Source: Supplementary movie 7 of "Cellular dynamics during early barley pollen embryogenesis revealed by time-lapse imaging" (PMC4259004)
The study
The authors follow individual immature barley pollen grains in culture, under conditions that support embryo formation from pollen, to describe how single grains respond.

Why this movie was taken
It is one of a set following single grains that were uni-nucleate microspores (about 30 µm across) when filming began. The pollen comes from a transgenic line (cv. Igri) expressing GFP with an SV40 nuclear localization signal, so green marks nuclei. Anthers were kept in 0.4 M mannitol for 1 day at 25°C and 1 day at 4°C; isolated pollen then spent 1 day in SMB medium before filming in KBP medium. Left panel: GFP fluorescence; right panel: differential interference contrast (DIC) of the same field, acquired synchronously. Confocal stacks of 9 images were taken every 3 min; the time per movie frame is not stated. No clock or scale bar is visible in the two frames seen.

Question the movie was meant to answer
What happens over time to the nucleus, the cell interior and the size of a single pollen grain in this culture?

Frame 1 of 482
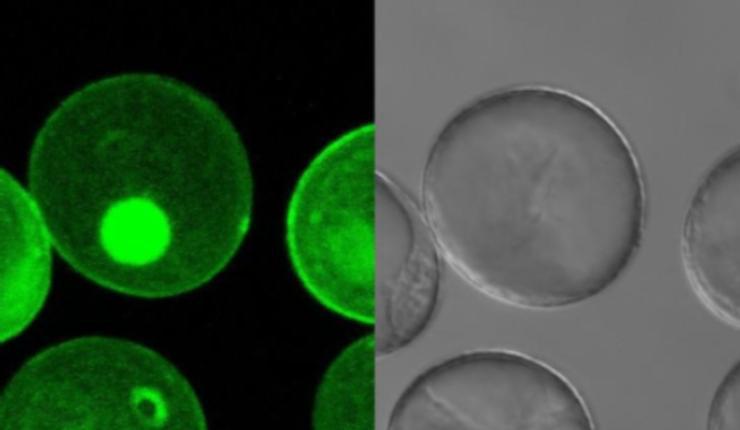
Each grain is a haploid barley microspore: one nucleus in a thin layer of cytoplasm around a large vacuole, enclosed by a tough exine with a single germination pore. In the anther it would divide asymmetrically into a small generative cell and a larger vegetative cell, then fill with starch as it matured into pollen. Starvation and cold in mannitol can divert it, so that in nutrient medium it divides repeatedly toward an embryo; other grains die or continue toward pollen. The movie asks which course this grain takes, using NLS-GFP, which is imported through nuclear pores and so reports nuclear number and an intact envelope.

The central grain is still uninucleate and apparently alive. It concentrates NLS-GFP in one round nucleus about a third of its diameter, so import is working and the envelope is closed; saturated signal hides any nucleolus. The nucleus lies off-centre, as expected when a vacuole fills the middle, and the smooth DIC interior, with only faint strands, fits that highly vacuolated state. The weak rim probably combines peripheral cytoplasm with wall autofluorescence. The small ring on the grain below is probably its pore rim, not a nucleus. Neighbours with a brighter, diffuse signal may differ in expression or condition; one frame cannot tell.

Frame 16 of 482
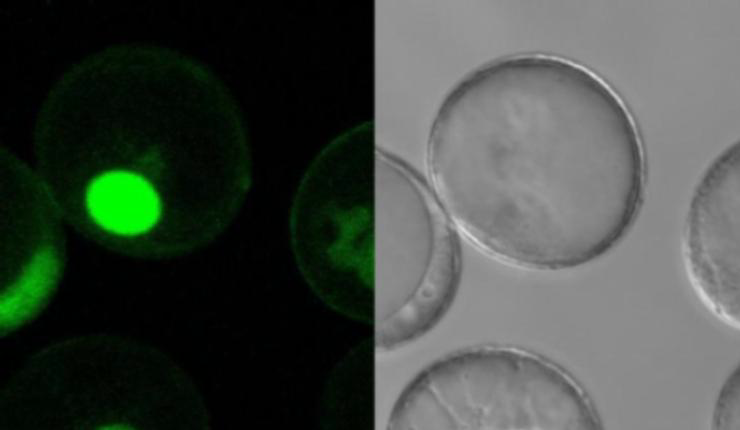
The central microspore has not divided, but it is actively moving its nucleus. The nucleus has shifted slightly toward the wall and changed from round to oval, while the grain's size is essentially unchanged. NLS-GFP stays sharply confined, so the envelope is closed and mitosis has not begun. The vacuole may be pressing the nucleus against the cortex, or cytoskeletal pulling may be stretching it; rotation of an already flattened nucleus could look similar. A faint wisp of GFP reaching from the nucleus toward the grain's middle is probably a cytoplasmic strand, and the DIC strands rearrange between views, consistent with live streaming.

The rim and diffuse background fade in every grain, which points to bleaching of wall autofluorescence or changed detection rather than lost expression. That unmasks the left neighbour's organisation: its GFP-bearing cytoplasm forms a crescent beside a large vacuole. The lower grain's ring has vanished as a nucleus enters view, consistent with the grain turning and the ring being its pore.

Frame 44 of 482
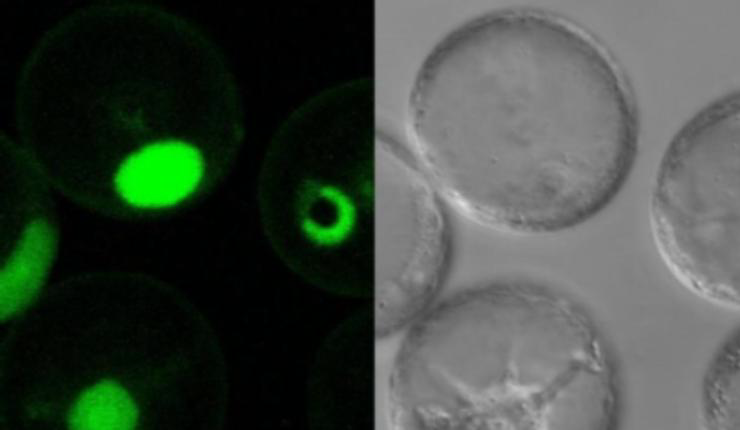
The central microspore is carrying its intact nucleus around the cortex rather than dividing. The nucleus slides along the wall past the grain's lowest part and up the opposite side, pauses there, then partly returns. A small bump on the wall keeps its place, so the grain is not simply rolling. Cytoskeletal transport and streaming probably drive this, while the vacuole confines the nucleus to peripheral cytoplasm. DIC supports that, transiently resolving a lens-shaped cytoplasmic pocket containing a round body, probably the nucleolus; together with confined NLS-GFP, this indicates interphase.

The nucleus flattens as it travels, with its long axis staying roughly parallel to the nearby wall, which favours vacuolar pressing. The grain widens gradually by about 5%, possibly through vacuolar water uptake, though focus may contribute. The GFP wisp stays near the grain's middle as the nucleus leaves, so my earlier strand from the nucleus is better read as separate cytoplasm.

The lower neighbour's nucleus sits among strands crossing its vacuole. In the right neighbour, GFP now surrounds a dark compartment, possibly a small vacuole.

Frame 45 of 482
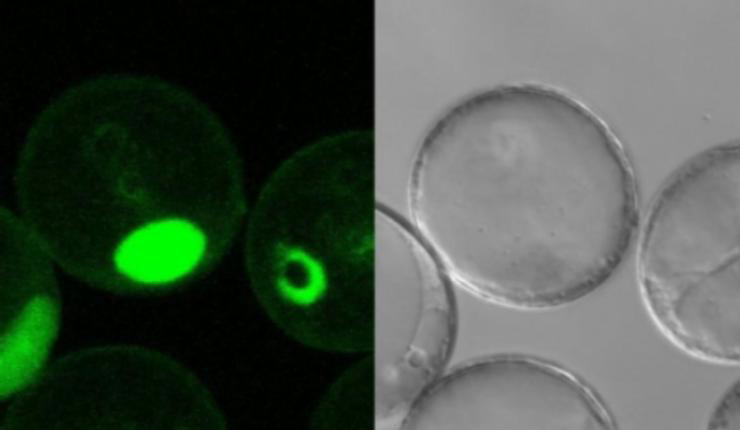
The central microspore essentially holds its state: its nucleus keeps the same place against the cortex, its flattened shape and sharply confined NLS-GFP, so the envelope remains closed and the grain is still in interphase. Its diameter is also stable. All the grains jump together as the view is repositioned and apparently refocused, so this is not cell motility.

The new optical section reveals faint looped GFP in the grain's interior, away from the nucleus, with a matching swirl in DIC. This is probably thin cytoplasm crossing or lining the vacuole, although a pore seen face-on could explain the loop. A clear strand now also crosses the right neighbour's vacuole.

The rim and diffuse signal brighten again, so changed focus or detection explains the earlier fading better than bleaching. The right neighbour's ring has shifted within its grain and narrowed to an oval, making a turning pore rim a serious alternative to my small vacuole.

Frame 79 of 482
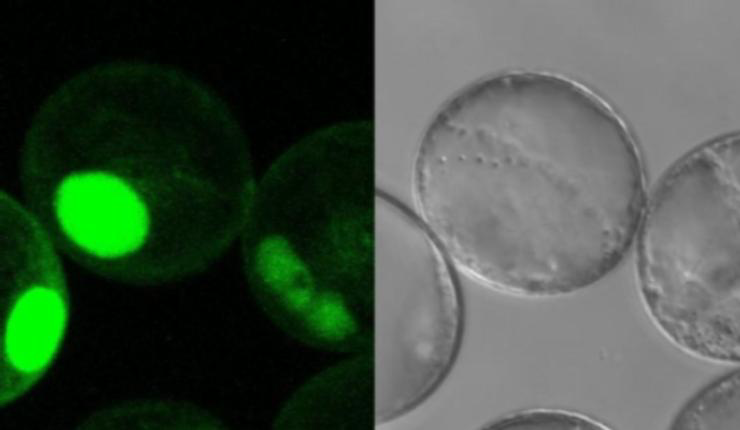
The central microspore is reorganising its cytoplasm while remaining uninucleate. Its nucleus stays near the same cortex for most of the interval, flattening and refilling slightly, then moves quickly along the wall toward the left neighbour and becomes broader. NLS-GFP stays confined, so there is still no mitosis. DIC first resolves a thin strand crossing the grain, and later rows of small granules, probably organelles on or along cytoplasmic strands. Such strands could carry streaming and reposition the nucleus, though a turn of the grain could explain the final jump. Its diameter is essentially stable.

The left neighbour's nucleus becomes a bright, sharp oval, and a round body at the same place in DIC is probably its nucleolus. My earlier "crescent of cytoplasm" was therefore probably this nucleus out of plane or flattened, although greater NLS-GFP accumulation is possible.

The right neighbour shows several separate GFP bodies, so it may be multinucleate. Its ring keeps roughly its place as they shift, favouring a pore rim.

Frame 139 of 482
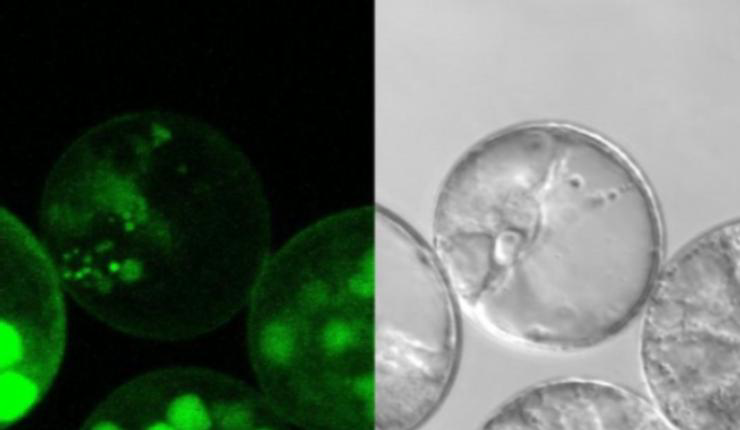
The central microspore loses its single intact nucleus. The nucleus first slides further along the cortex, then NLS-GFP dims by about a third over some 20 frames while still confined, although the left neighbour's nucleus stays saturated, so detection is not the cause. Within two frames it then spreads into the adjoining granular cytoplasm, so the envelope has opened. A few frames later GFP gathers into more than a dozen bodies of unequal size, scattered in that same cytoplasm and still shifting at the end; no pair of daughter nuclei forms.

The left neighbour shows what mitosis looks like here. Its oval nucleus stays saturated until it empties in a single step, GFP fills the cytoplasm, one frame later two zones refill, and in the next they are two compact bright nuclei. The central grain's slow dimming and scatter do not match this. Nuclear breakdown in a failing cell, with GFP in fragments, vesicles or aggregates, is therefore likelier than micronuclei from missegregated chromosomes, which I cannot exclude.

DIC shows the cytoplasm collecting on one side, bordered by sharp, straight strands that may be taut cytoplasm or a misplaced partition. Grain size is stable, so the grain has not collapsed. The right neighbour's several round, separate nuclei strengthen the multinucleate reading.

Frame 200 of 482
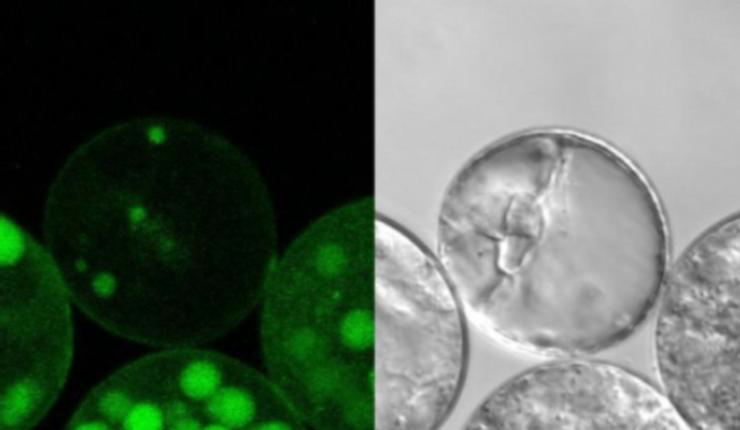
The central microspore consolidates its scattered GFP bodies but does not rebuild a normal nucleus. More than a dozen bodies quickly give way to a few larger, rounder ones while the diffuse cytoplasmic signal fades. By the end, three main bodies and a fainter small one remain, all far smaller than the original nucleus and nearly stationary. Micronuclei that merged and resumed import would explain this, but so would GFP vesicles coalescing while others are degraded in a failing cell; without a DNA marker I cannot decide.

The sharp partitions keep almost the same angular layout throughout, which favours misplaced walls over streaming strands, although stalled cytoplasm remains possible. Particles still move within the large vacuole, but Brownian motion could do that. Stable diameter shows neither collapse nor growth.

The left neighbour, by contrast, divides again. Of its two daughter nuclei, one dims and stays flattened near the wall while the other remains saturated and rounds up. About 30 frames after the first mitosis this bright one empties into the cytoplasm in one step, two zones refill in the next, and two separate nuclei follow, while the dimmer sister stays in place. So the grain gained nuclei by two mitoses, with the sisters already out of step. The lower neighbour, now touching the central grain, displays several round nuclei.

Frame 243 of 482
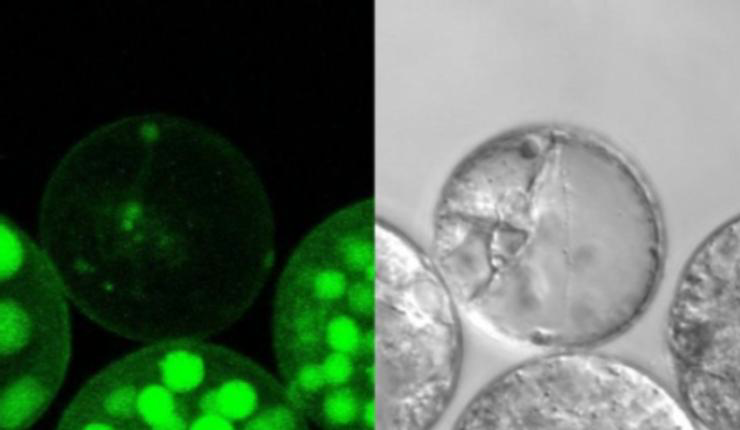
The central grain is failing to restore a nucleus, and its NLS-GFP bodies are losing ground. The one near the left neighbour dims, then leaves only small specks; the middle one becomes a close cluster of two or more; the one at the cortex persists but weakens by roughly a third. Since the neighbours' nuclei stay bright or brighten, general bleaching is unlikely. This weakens my merging-micronuclei reading and favours fragmentation or degradation in a failing cell, though bodies leaving the imaged depth could contribute.

A faint GFP line now joins the cortical body to the middle cluster beside the DIC partition, so at least some of that structure probably contains or borders cytoplasm. Fine, beaded strands appear and change position across the large vacuole, so some cytoplasm may still be mobile. Diameter is stable, without collapse.

The left neighbour shows three nuclei. The middle one swells until it saturates, then empties into a diffuse haze just before the end while the others stay intact, as in its earlier mitoses. The last fluorescence image shows it whole again, but it matches an image from several frames earlier and is probably out of sequence. The right grain goes from a few visible nuclei to at least seven, rather abruptly; division is possible, but turning could equally bring existing nuclei into view.

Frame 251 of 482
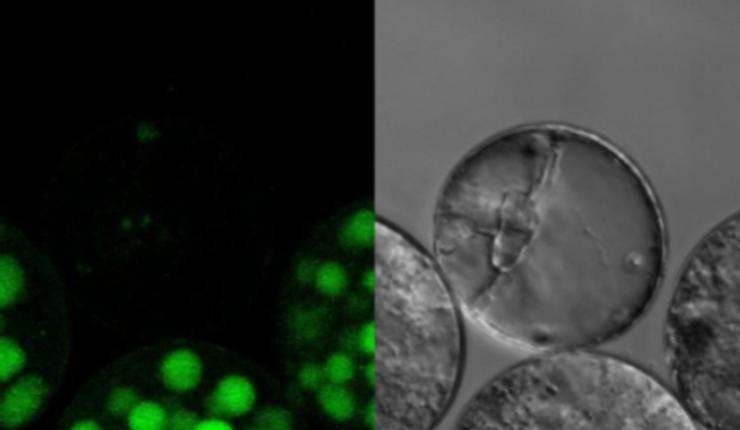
The central grain holds its state of arrested nuclear organisation: no nucleus re-forms, and the remnant NLS-GFP bodies stay at the cortex and beside the partition. Their apparent dimming says nothing about import or degradation, because the neighbours' nuclei and the grains' rims dim with them in one step and stay dim, so detection has been reduced. The single bright fluorescence image within this stretch repeats a pattern seen well before it while DIC runs on, so it is probably out of sequence and reports no recovery.

The left neighbour goes on dividing. The nucleus that had emptied is followed by a compact, blunt-edged nucleus at its place, and then the nucleus above it is replaced by a diffuse patch for about two frames before a round nucleus returns there, probably a second envelope opening and closing. The grain is only partly in view, so both daughters cannot be counted.

DIC shows the central grain's partitions keeping their basic layout and the grain its diameter, so neither collapse nor swelling is under way. Meanwhile, the beaded strand crossing the large vacuole leaves its long, nearly straight course and appears as a short oblique segment, while a small particle appears at different places in the vacuole. The strand may be detaching or only tilting through the focal plane. Since drift could carry both, this motion is not evidence that the cytoplasm is still alive.

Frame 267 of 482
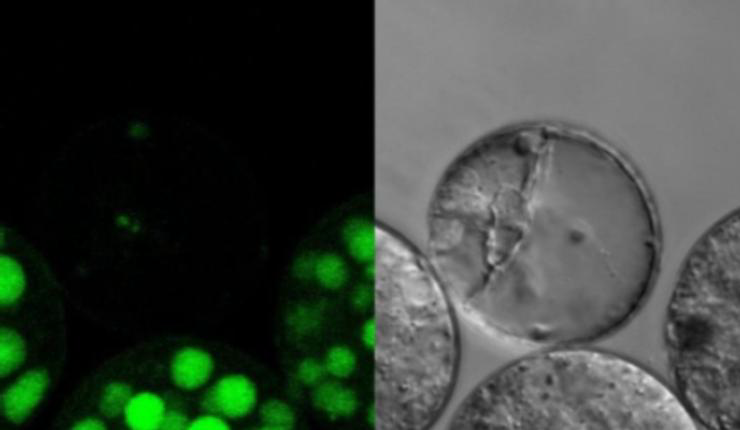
The central grain remains arrested: its NLS-GFP stays in weak remnants, and no nucleus is rebuilt. The cluster beside the partition changes between a pair and nearly one spot, then is two again, so small tilts or focus explain this better than fusion or division. In DIC, a distinct round body at the cortex matches the cortical GFP remnant in position. It is probably compact and perhaps membrane-bound, which fits either a condensed nuclear fragment or a micronucleus.

A GFP speck appears at two different places in the grain's lower part, then disappears, while a particle seen in DIC wanders across the vacuole. Loose fragments drifting in vacuolar sap could explain both. The beaded strand becomes long again before shortening, so I withdraw my suggestion that it was detaching; tilting through focus is likelier. A pale rounded compartment becomes clearer in the cytoplasm beside the left neighbour, possibly a swelling vesicle. Diameter holds.

The neighbours keep bright, discrete nuclei, with no clear division.

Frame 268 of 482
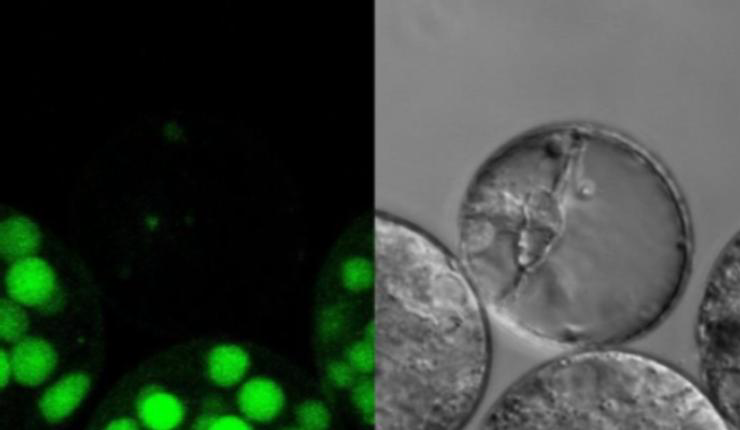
The central grain stays arrested, with no nucleus rebuilt. All the grains jump together because the view is repositioned, so this is not motility. Allowing for that, the cortical NLS-GFP remnant, the DIC partitions, the pale rounded compartment and the grain's diameter keep their places and size. One spot beside the partition persists, while its close companion is replaced by a fainter, more distant speck. This could be the same fragment displaced or another entering the imaged depth, so it is not evidence of separation.

In the vacuole, the dark particle and beaded strand are no longer visible, and a small bright round body lies beside the partition. It may be the same particle, moved and seen at a different focus, or a separate vesicle.

The shift exposes more of the left neighbour, revealing at least six bright nuclei. They were mostly outside the view before, so this is not new division, but it strongly supports several completed nuclear divisions. Walls between them are unresolved, so that grain may be multicellular rather than simply multinucleate.

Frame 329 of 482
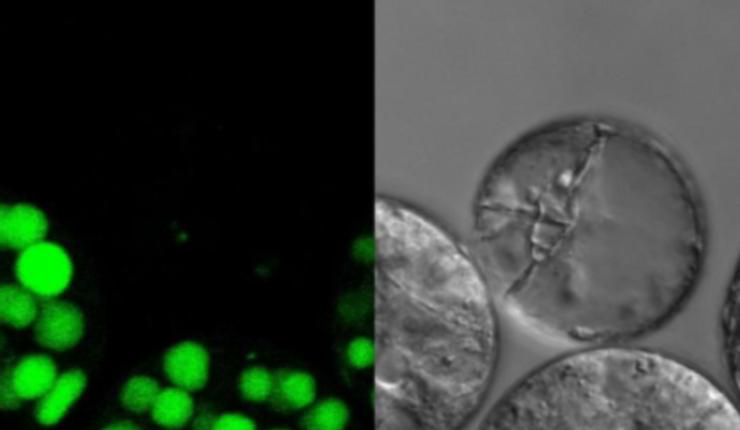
The central grain is disintegrating internally rather than recovering. Its cortical NLS-GFP remnant persists at first, then becomes undetectable while the neighbours' nuclei stay bright. Release, degradation or quenching of the GFP would fit; departure from the imaged depth is also possible. In DIC, the round body there no longer sits at the cortex: a similar body appears beside the partition, then further in, so it may have come loose. The pale compartment becomes irregular and is replaced by straight strands reaching the wall, so it probably burst or collapsed, weakening my swelling-vesicle reading. A small vesicle drifts in the vacuole, but the diameter holds, probably because the exine supports a dead or dying cell.

The neighbours meanwhile divide. In the lower grain, a bright nucleus dissolves into a diffuse patch and two smaller nuclei take its place and remain paired. In the left grain, a large saturated nucleus empties between two frames into a patch among intact nuclei; the next frame shows two facing bands of NLS-GFP, and then two small nuclei that round up. This order, envelope opening and then two nuclei resuming import, is mitosis and cannot be a single nucleus leaving focus. The patch's limited spread beside intact nuclei suggests separate cells.

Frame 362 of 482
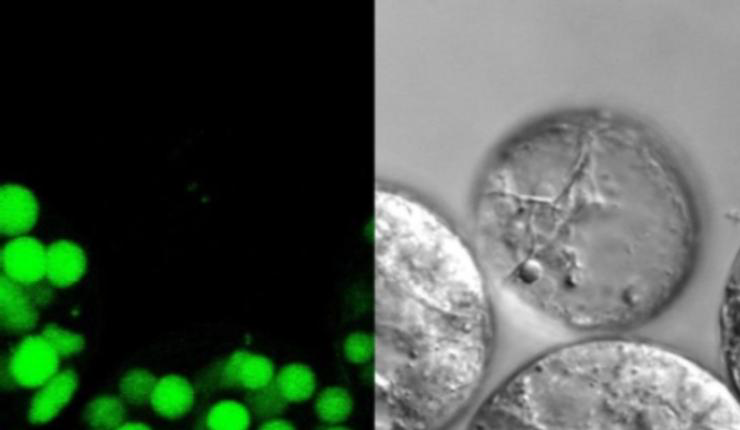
The left neighbour is clearly proliferating by mitosis. Its largest NLS-GFP nucleus swells slightly, empties into a diffuse patch, and within a few frames two smaller nuclei stand at the same place, becoming rounder and larger while nearby nuclei largely keep their places. This is an envelope opening and then nuclei re-forming around separated chromosomes and resuming import. Late on, another round nucleus gives way to a diffuse patch and then a small lobed body, probably a second division just finishing. In the lower grain a round nucleus also dissolves into a faint patch and dimmer nuclei follow, which fits a division there too.

The central grain shows no such recovery: only faint GFP specks come and go, so almost nothing still concentrates the reporter. A round vesicle appears beside the upper partition, reaches the wall, and later a similar body lies in the large vacuole and then at the partition's base. If it is one body, the partitions do not seal off the compartments, weakening my misplaced-wall reading. The diameter remains stable, and the partitions' altered look at the end may partly reflect refocusing.

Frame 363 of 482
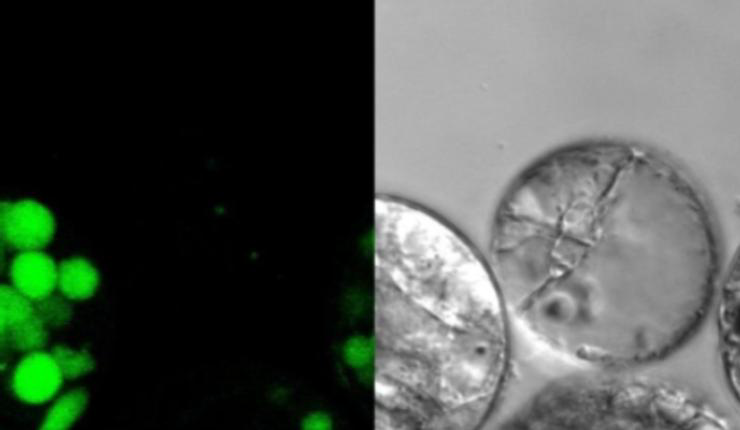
The central grain stays arrested and no nucleus is rebuilt. The field has been repositioned and refocused, so most of this abrupt change is a new optical section. The central and lower grains have also moved slightly relative to the left one, probably by passive settling.

In this section, a nearly straight partition spans the central grain from wall to wall, with small angular compartments on one side and the large clear vacuole on the other. A border resolved at more than one depth suggests a sheet rather than isolated strands, which revives my misplaced-wall reading. A collapsed sheet of cytoplasm remains possible. The vesicle at its base is probably the same body out of focus, still on the vacuolar side. Only faint GFP specks persist, and the diameter holds.

The left neighbour keeps its round nuclei and its small lobed one, so nuclear reassembly there has not visibly advanced. The lower neighbour's nuclei dim or disappear because that grain has shifted out of view and focus, not because it lost them.

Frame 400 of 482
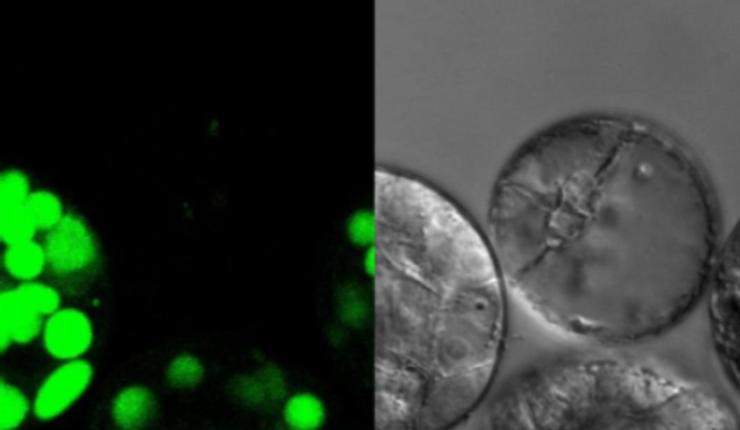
The left neighbour is proliferating, with its nuclei dividing one after another rather than in step. The small lobed nucleus rounds up, fills with NLS-GFP around a dark spot that is probably the nucleolus, and becomes bright and smooth, as expected when a telophase nucleus resumes import. Meanwhile the uppermost large nucleus turns mottled and gives way to two small angular bodies that enlarge and round. One of the bright pair beneath it is then replaced by two smaller nuclei. Its partner first swells, then abruptly dims to a diffuse patch, probably an envelope opening for mitosis. That patch stays local while adjacent nuclei remain bright, and thin straight borders in DIC surround a compartment with a nucleolus-like body. Both favour a walled, multicellular structure, as in embryogenic pollen.

The central grain only persists as a shell, with faint GFP specks and stable diameter. A vesicle drifts to several places, always on the vacuolar side of the unchanged partition, which is compatible with a continuous sheet. The lower grain's extra nuclei reappear as it returns to view.

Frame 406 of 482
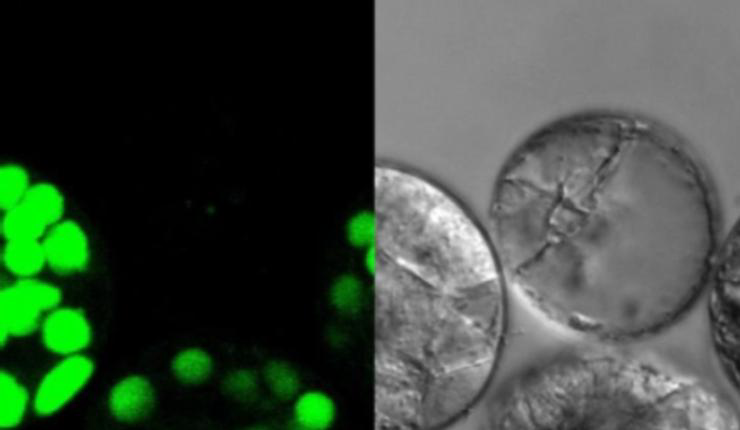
The left neighbour is completing the nuclear cycle I saw begin. The diffuse NLS-GFP patch brightens and contracts into a compact, slightly angular nucleus, while the haze below it clears, as expected when envelopes close around separated chromosomes and import draws the reporter back out of the cytoplasm. This recovery strengthens the mitosis reading. Only one nucleus is clear, however; a briefly lumpy lower edge could be its sister overlapping in depth, so two daughters are not shown. DIC finally resolves two straight borders reaching the grain's outer wall, which supports cell walls inside it, although the nucleolus-like body disappears with the change of optical section.

In the lower grain, a dim patch resolves into two small nuclei. They may be daughters resuming import, but a nearby nucleus also sharpens, so rising into focus is equally possible.

The central grain remains an inert shell of stable diameter. Its vesicle wanders within the vacuole and then vanishes from the section, and only GFP specks persist.

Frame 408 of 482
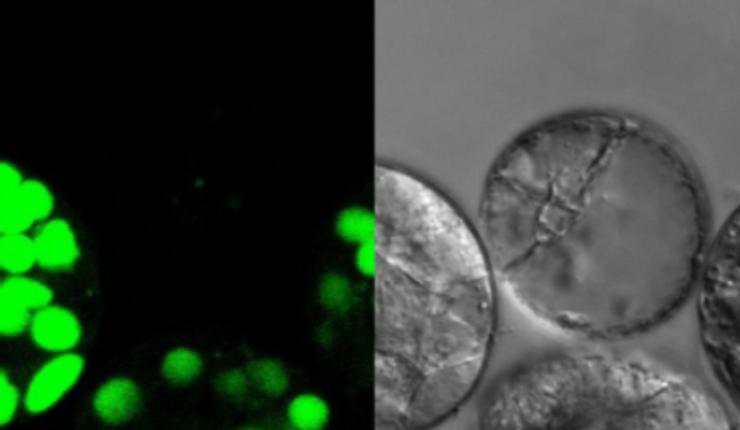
The left neighbour's nuclear cycle shows no visible step forward here, and the central grain stays inert. The common displacement of all the grains is repositioning, not motility. In the left grain, the angular NLS-GFP nucleus nearest the outer wall remains bright and becomes slightly more tapered, but has not rounded. It still has a fuzzy lower edge, so it may be a recently re-formed nucleus or one overlapping its sister in depth.

The nucleolus-like body in that grain's walled compartment briefly returns in DIC and then blurs again, confirming that its earlier disappearance reflected focus, not nucleolar breakdown. A tiny GFP speck also appears between the nuclei and the outer wall and sits slightly further out next time, probably a small vesicle or aggregate in the cytoplasm.

The central grain's partition, compartments and diameter hold. Its few faint GFP specks change place, compatible with passive drift of debris. Extra nuclei in the right grain are briefly exposed, not newly formed.

